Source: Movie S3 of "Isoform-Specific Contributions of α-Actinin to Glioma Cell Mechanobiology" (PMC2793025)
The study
The authors use isoform-specific siRNA against α-actinin-1 or α-actinin-4, two non-muscle forms of an actin-binding protein found in the cytoskeleton and at adhesions, in cultured U373-MG human glioma cells. They examine the structure, mechanics and motility of the cells and compare them with cells given a non-targeting control siRNA.

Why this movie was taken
It is one of a set filming random migration in control and siRNA-treated cells. The cells here were transfected with siRNA against α-actinin-4 (siACTN4) and received no drug. They are on collagen-coated tissue culture plastic. Imaging is phase contrast with a 10× magnification, in a single panel, with no fluorescent marker; grey levels do not report any protein. Frames were taken every 15 min for at least 6 h; the file has 25 frames. No clock or scale bar is visible in the frames supplied. The control and α-actinin-1 siRNA cells are in separate movies.

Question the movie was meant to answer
How do glioma cells treated with α-actinin-4 siRNA move and change shape over several hours, and how far does each cell travel?

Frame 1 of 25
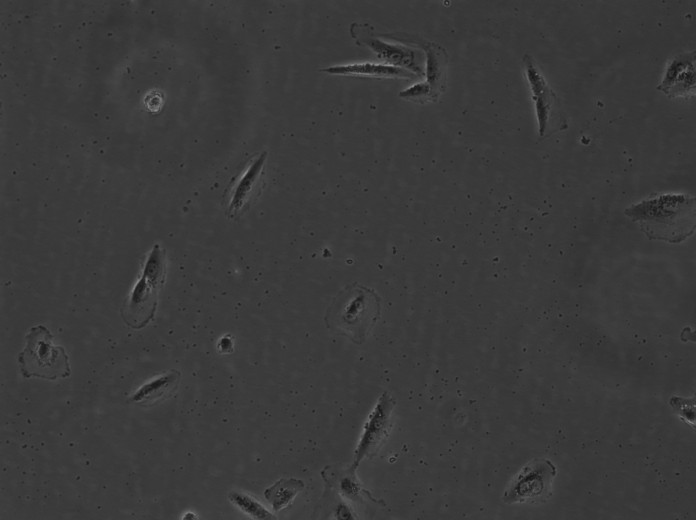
These glioma cells crawl on collagen by coupling actin assembly to adhesion. Actin polymerization normally pushes out a thin lamella, integrins grip the collagen beneath it, and myosin II pulls on the actin network to bring the body forward and release the rear. α-Actinin dimers crosslink actin filaments and help tie them to integrin adhesions, so losing α-actinin-4 could weaken force transmission, protrusion or rear release. α-Actinin-1 is not targeted here and may partly compensate. The movie will test how far cells still travel and reshape, though knockdown in each cell cannot be read from phase contrast.

The cells are already attached and mostly well spread, so protrusion and adhesion have not been abolished. Many have a thick, spindle-shaped body with a thin lamella along one flank, as in the broad fan of the cell near the right edge. Others, including the central cell, spread thin lamella around most of the nucleus, with no clear front. Most cells are isolated and free to wander, but small groups at the top and bottom touch, which may constrain them. The compact, rounded cell at upper left is poorly spread; it could be dividing, detaching or dying. One frame cannot establish direction or speed.

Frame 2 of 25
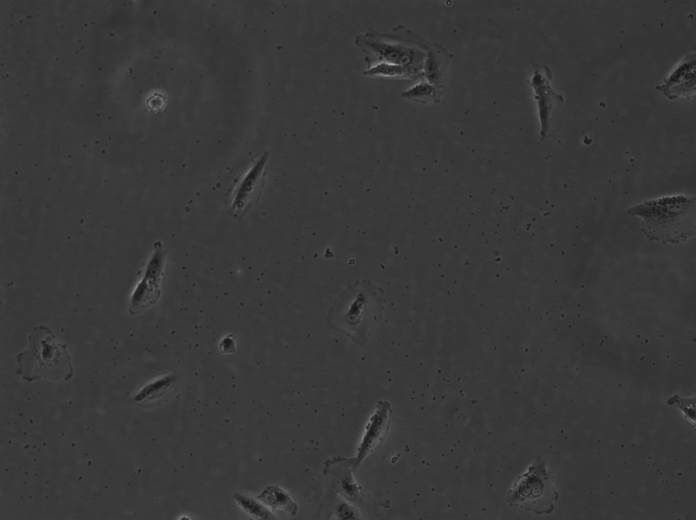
Over these 15 minutes the cells mostly remodel their edges, with little net travel once the slight shift shared by the debris is discounted. The clearest event is in the top group, where the long spindle cell pulls in its outer tip and loses roughly half its free length, while its upper neighbour spreads lamella along its far side. Adhesions at that tip probably let go and actomyosin tension drew the process in, so at least this cell can still release and contract after siACTN4 treatment.

The elongated left-hand cell or closely apposed pair also withdraws the lamella at its lower end, and the spindle above the bottom group shortens from its free end. The cell near the lower right corner does the opposite, pushing out new, irregular lamella, presumably by actin assembly. The central cell and the spindle at upper left barely move. The rounded cell stays compact, without dividing or spreading, so its state remains unresolved.

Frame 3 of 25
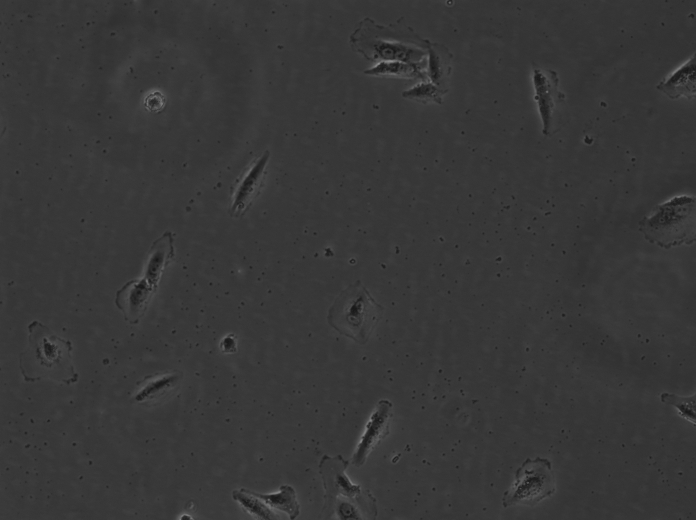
The left-hand elongated body now resolves into two cells pulling in opposite directions, which settles the earlier doubt in favour of a closely apposed pair. Each has its own dark body and outward lamella, joined at a narrow waist. Actin assembly is probably driving both outer edges while the contact between them thins. This could be contact-induced repolarization or late separation of sister cells, but no division was seen.

The cell at the right edge draws in its pointed tail and replaces it with a rounded, ruffled lamella, so after siACTN4 treatment a cell can retract a process and re-protrude there within 15 minutes. In the top group, the upper cell fans its lamella outward. The spindle to its right keeps separate, ragged projections along one flank, with little body displacement. The central cell straightens part of its margin, perhaps as tension pulls between remaining adhesions. The rounded cell remains compact.

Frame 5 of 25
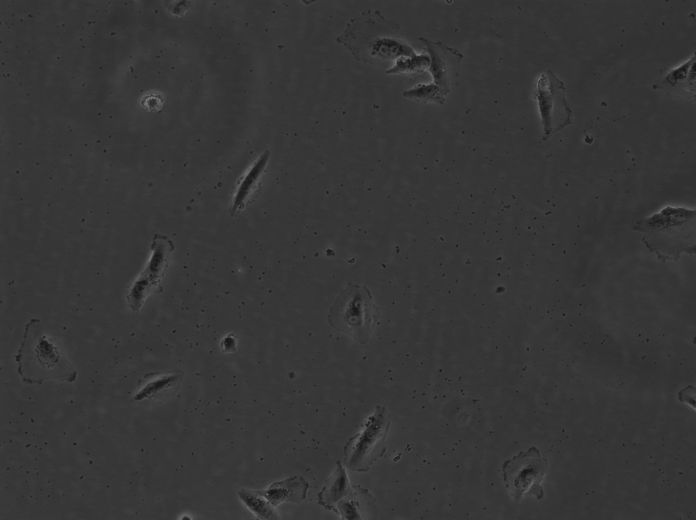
Over this half hour some siACTN4 cells turn edge remodeling into small body movements, so lamella, adhesion and contraction are still coupled. In the broad cell at the right edge, the lower lamella advances first, then nearly stalls as the thick upper margin closes in behind it. This fits actin-driven protrusion followed by adhesion release and myosin-driven retraction, with the cell moving sideways to its long axis. The cell near the lower right corner also polarizes, with a fan on one side and a narrow tail on the other.

The spindle right of the top group widens its flank lamella without following it, so protrusion alone does not carry the body. A rounded body also stands out at its upper end, either a vacuole or part of a second, overlapping cell. Within the top group, the upper cell fans outward, its lower neighbour shortens, and a notch opens between the upper cell and the group's right-hand member.

The upper-left spindle draws in much of its thin flank lamella without moving, so its stillness comes with a loss of protrusion. The left pair did not continue to separate: the lower cell lost its outward lamella and the waist filled in, so my reading of opposed pulling was premature. The rounded cell remains compact.

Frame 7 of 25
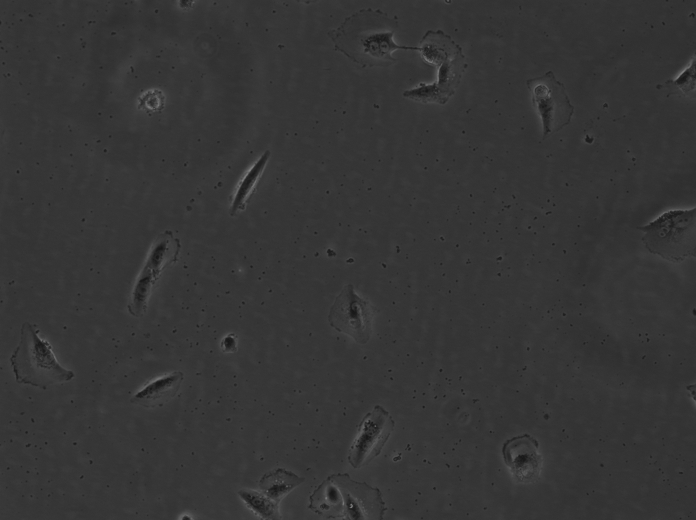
The top group is pulling apart: the left cell still shares contact with its middle neighbour 15 minutes in, then by the end the two bodies have parted, joined only by a thin, straight strand. Both carry lamella on their outer sides, so opposed traction probably broke most of the contact and drew the rest into a taut tether. The middle cell moves further, toward its remaining partners, perhaps recoiling as well as crawling.

Elsewhere, retraction reshapes cells more than it carries them. In the bottom group, a spindle draws in its upper tip, leaves the cell above and spreads lamella around its body. The cell at the far left hollows its inner margin between two anchored corners, consistent with contraction behind an outward lamella. The lower-right cell loses its tail, briefly fans sideways, then keeps lamella mainly at its upper end and edges that way.

The left pair lengthens without separating. The rounded cell now has a scalloped rim, either blebs or early spreading.

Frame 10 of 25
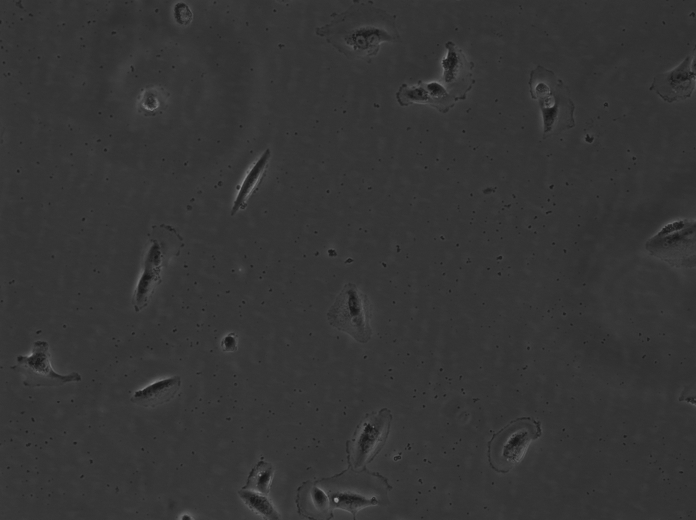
The lower-right cell keeps returning to a front on its upper-left flank, so a siACTN4 cell can hold its polarity while its spread area changes greatly. It first spreads lamella almost all round, then narrows to a crescent along that flank with a straight rear opposite, and its body advances about a quarter of its length over these 45 minutes. Actin assembly probably drives the crescent while contraction clears the rear.

The top tether is gone within 15 minutes. The freed left cell spreads lamella over its former contact side and moves on, away from its ex-partners, which stay joined. At the far left, the broad lamella holds briefly, then collapses to a thin remnant as the upper tip draws in, leaving a tail. The right-edge cell keeps advancing sideways, its upper margin following.

In the bottom group, lamella of the lower cells meets the cell above, forming a narrow bridge. In the spindle right of the top group, the rounded body becomes more distinct and a second, smaller round profile appears between it and the dark lower body. These could be vacuoles, or a rounded second cell. The central cell and upper-left spindle stay put.

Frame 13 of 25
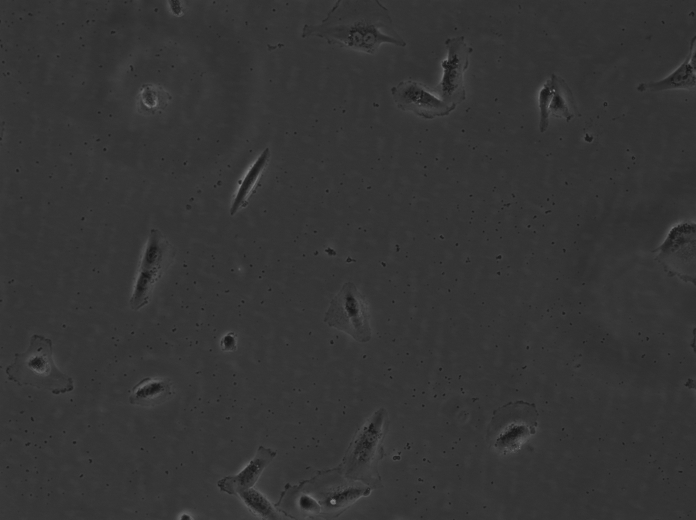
The siACTN4 cells keep adding and withdrawing side protrusions, but not every cell loses its front. The lower-right cell keeps lamella on its upper-left to upper side throughout, while a short process appears at its rear and then a small lobe at its lower end, each gone within about 15 minutes. Its body edges only slightly forward, so the competing protrusions probably cost it travel. The far-left cell spreads lamella around its tail, pulls that corner in, then spreads there again.

The cell right of the top group opens into two dark, elongated arms joined at the top. The rounded profiles seen earlier probably included a second, overlapping cell that is now spreading, though one cell splitting its body is not excluded.

The freed top cell fans upward between two stretched corners; paired nucleus-like profiles suggest it is binucleate. The upper right-edge cell trades its fan for a growing, pointed process, while the broad cell below it keeps advancing its lower lamella. The central cell and upper-left spindle remain nearly stationary.

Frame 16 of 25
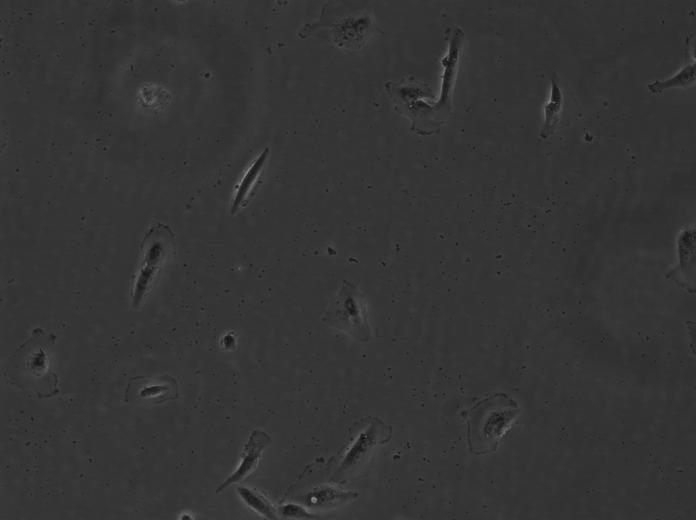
The lower-right cell continues to travel behind the front it has held for hours. Its lamella concentrates on the upper-left flank within 15 minutes and stays there, though it thins midway, and the body follows over 45 minutes behind a straight rear edge. Actin assembly probably drives the fan while contraction draws in the rear, so siACTN4 cells can sustain coupled crawling.

The two dark bodies right of the top group slide from side by side to nearly end to end, sharing a flank lamella. A bright-spotted waist still separates them, so two cells in close contact fit better than one deforming body, although membranes cannot be resolved.

In the top group, the right cell narrows and lengthens while lamella fans from below the junction; the body on its left now shows two dark parts divided by a bright line, probably two cells. A small bottom cell parts from its neighbour and stretches, with lamella ahead and a tail behind. The far-left cell retracts its lower-right corner and widens leftward, and the oval cell nearby spreads at both ends. The left pair pushes a rounded lamella upward yet barely travels. The rounded upper-left cell looks flatter and granular, possibly spreading or degenerating. The central cell and upper-left spindle remain in place.

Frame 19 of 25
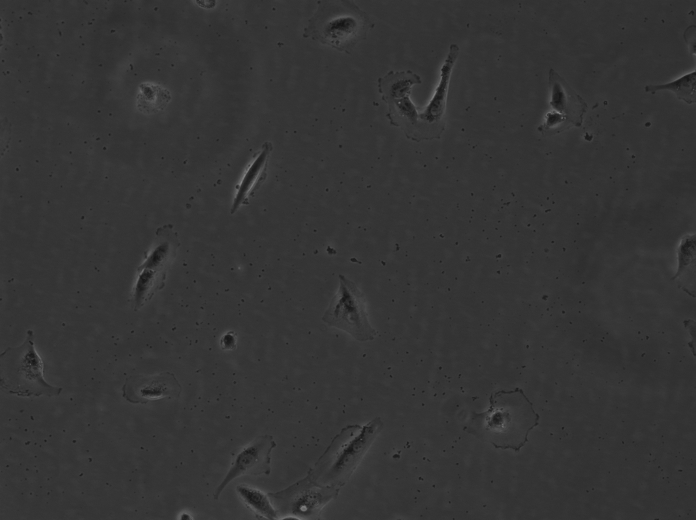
The lower-right cell ends its long run by dismantling its front and rebuilding it on the opposite side, so a siACTN4 cell can lose an established polarity quickly. Its lamella shrinks within 15 minutes to leave a compact body, spreads again around most of it, then grows into a broad fan facing back toward the former rear, leaving a short tapered remnant. The body stalls meanwhile. Contraction with adhesion release probably caused the collapse, and renewed actin assembly the fan.

Right of the top group, the two bodies are now clearly divided by a sharp, bright boundary that lasts at least 30 minutes. This supports two cells in close contact, and no division was seen. The lower one compacts while lamella spreads sideways from beside the upper.

The small bottom cell that parted from its neighbour shrinks its fan to branching arms, then refills lamella along one flank while a long tail persists. The far-left cell stretches a concave rear between two corners while its lamella extends outward. The top cells stay joined as the left-hand ones curve into a hook. The central cell and upper-left spindle still hardly move.

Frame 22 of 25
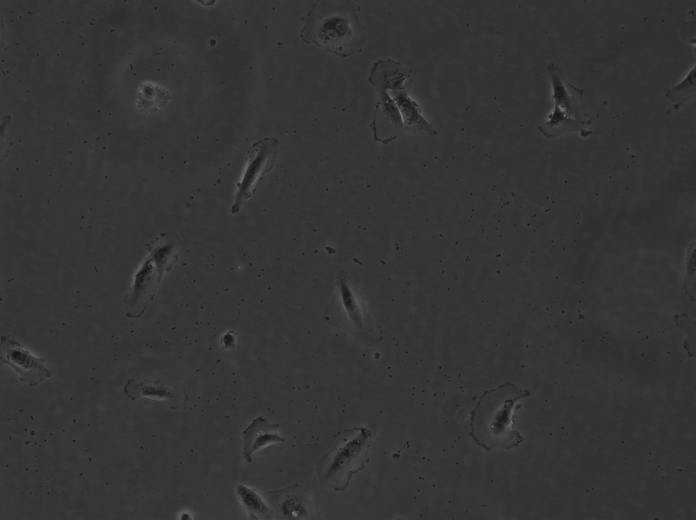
The siACTN4 cells are cycling through collapse and re-spreading, so they rebuild their fronts with little net travel. The lower-right cell again loses its fan and becomes compact within 15 minutes, shifting toward that fan by about a third of its length. It then rebuilds lamella on the opposite side over the next half hour, forming a crescent with a concave rear, and its body drifts back, ending near its start. Adhesion release with contraction, then renewed actin assembly, probably drives this second reversal.

In the top group, the long arm disappears within 15 minutes. Its body compacts against its neighbour, then stretches outward while a bright boundary persists between them. The hooked neighbour is two bodies, so three cells are joined here.

The small bottom cell releases its tail, moves a short way, then fans sideways. The large cell beside it loses its lamellar bridge by the end. The far-left cell loses most of its broad lamella, retracts its upper corner and slides toward the edge of the field. The long-inactive upper-left spindle grows lamella at its upper end and along its flanks, so it was quiescent rather than unable to protrude. The central cell's body narrows but stays put.

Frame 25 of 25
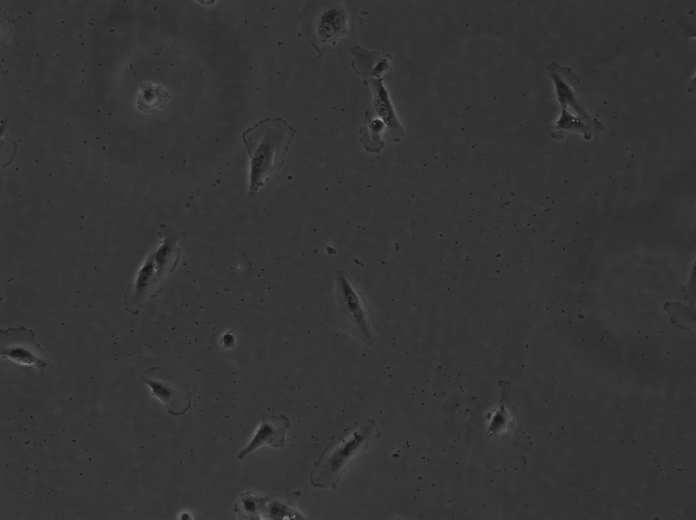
The siACTN4 cells end the movie still repolarizing, and a cell that sat nearly idle for hours has started to crawl. The upper-left spindle draws in its tail, briefly extends it again, then retracts it as its upper lamella widens into a broad fan and the body shifts that way. Actin assembly and rear contraction are probably coupled here. The lower-right cell swings its crescent from its left flank to below the body within 15 minutes without losing its spread, then thins it beside a narrow process above, while the nucleus barely moves: a turn of polarity rather than another collapse. The small bottom cell swings its fan to the upper right and grows a new tail behind. The oval cell near the far left also polarizes, with a fan on one side and a concave rear.

In the top group of three, two cells splay apart, then the outer one retracts its arm and swings back against its neighbour, which rounds up, perhaps under contraction or overlap. The third pulls upward, keeping a narrow contact, and its lamella reaches the binucleate cell freed earlier.

The central cell stays put, and the once-rounded cell is flat and granular but goes nowhere. Protrusion, retraction and adhesion release all persist after siACTN4 treatment; whether travel is altered needs the control movie.

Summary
Glioma cells crawl by pushing out actin-driven lamella, gripping collagen through integrins and using myosin to pull the body and rear along. α-Actinins crosslink actin and link it to adhesions, but all these steps remain visible after α-actinin-4 siRNA. The molecular causes are inferred, since phase contrast shows only shape and position. Over 6 h, most cells mainly remodeled their edges while a few crawled. The broad right-edge cell advanced sideways, its rear following, until it had largely left the field. By 1.5 h the top group was pulling apart, joined by a tether that was soon gone, and the freed binucleate cell crawled steadily away. The lower-right cell held a front on its upper-left side and travelled until about 4 h, then collapsed, reversed twice by 5.25 h and finally swung its lamella below. A small bottom cell left its neighbour by about 3.5 h, released its tail by 5 h and turned its fan to the upper right by 6 h. The upper-left spindle lost its flank lamella in the first 1–1.5 h, stayed almost idle until about 5 h, then formed a broad fan and moved. The central cell changed shape in place.

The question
This movie answers partly. The shape changes are clear: cells switch among spindle, fan, crescent and compact forms, often within 15–30 min (frames 5, 10, 19 and 25). Travel is uneven. Taking the upper-left spindle's starting length as one body length, the central cell, oval cell and left pair end within a fifth of it. The upper-left spindle moves about 0.3, nearly all late, and the large bottom spindle about half. The small bottom cell, lower-right cell and freed top cell each go about one, and the right-edge cell's rear goes at least that far. Ten cells followed throughout have a median net displacement near 0.35, against about 0.7 for eight in the control movie, whose paths are also longer. This suggests reduced travel, but it is one field each and some cells touch, overlap or leave. In mouse lung fibroblasts, ACTN4 knockdown also slows migration (PMC2978680). Micrometres need a scale.

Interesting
1. The lower-right cell travels about one body length behind a stable front for hours, then repeatedly re-fronts without getting further. Its polarity or adhesions may have become unstable. I am confident of the behavior but not of its link to knockdown. Compare reversal rates with control and rescued cells, imaging actin and paxillin.

2. The upper-left spindle starts crawling after hours of near-stillness, while the central cell never leaves. Knockdown level, cell-cycle stage or local adhesion may differ. The contrast is clear, the cause unknown. Track cells longer, with a cell-cycle reporter, then stain each for α-actinin-4.

3. Right of the top group, rounded profiles (frames 5–10) give way to two dark bodies that slide from side by side to end to end (frames 13–16) and stay distinct to the end (frames 19 and 25). Two overlapping cells in contact seem likeliest, with moderate confidence; one cell inside another is speculative. A control pair also overlaps under shared lamella, so this need not reflect knockdown. Membrane and nuclear labels with confocal sections would decide.

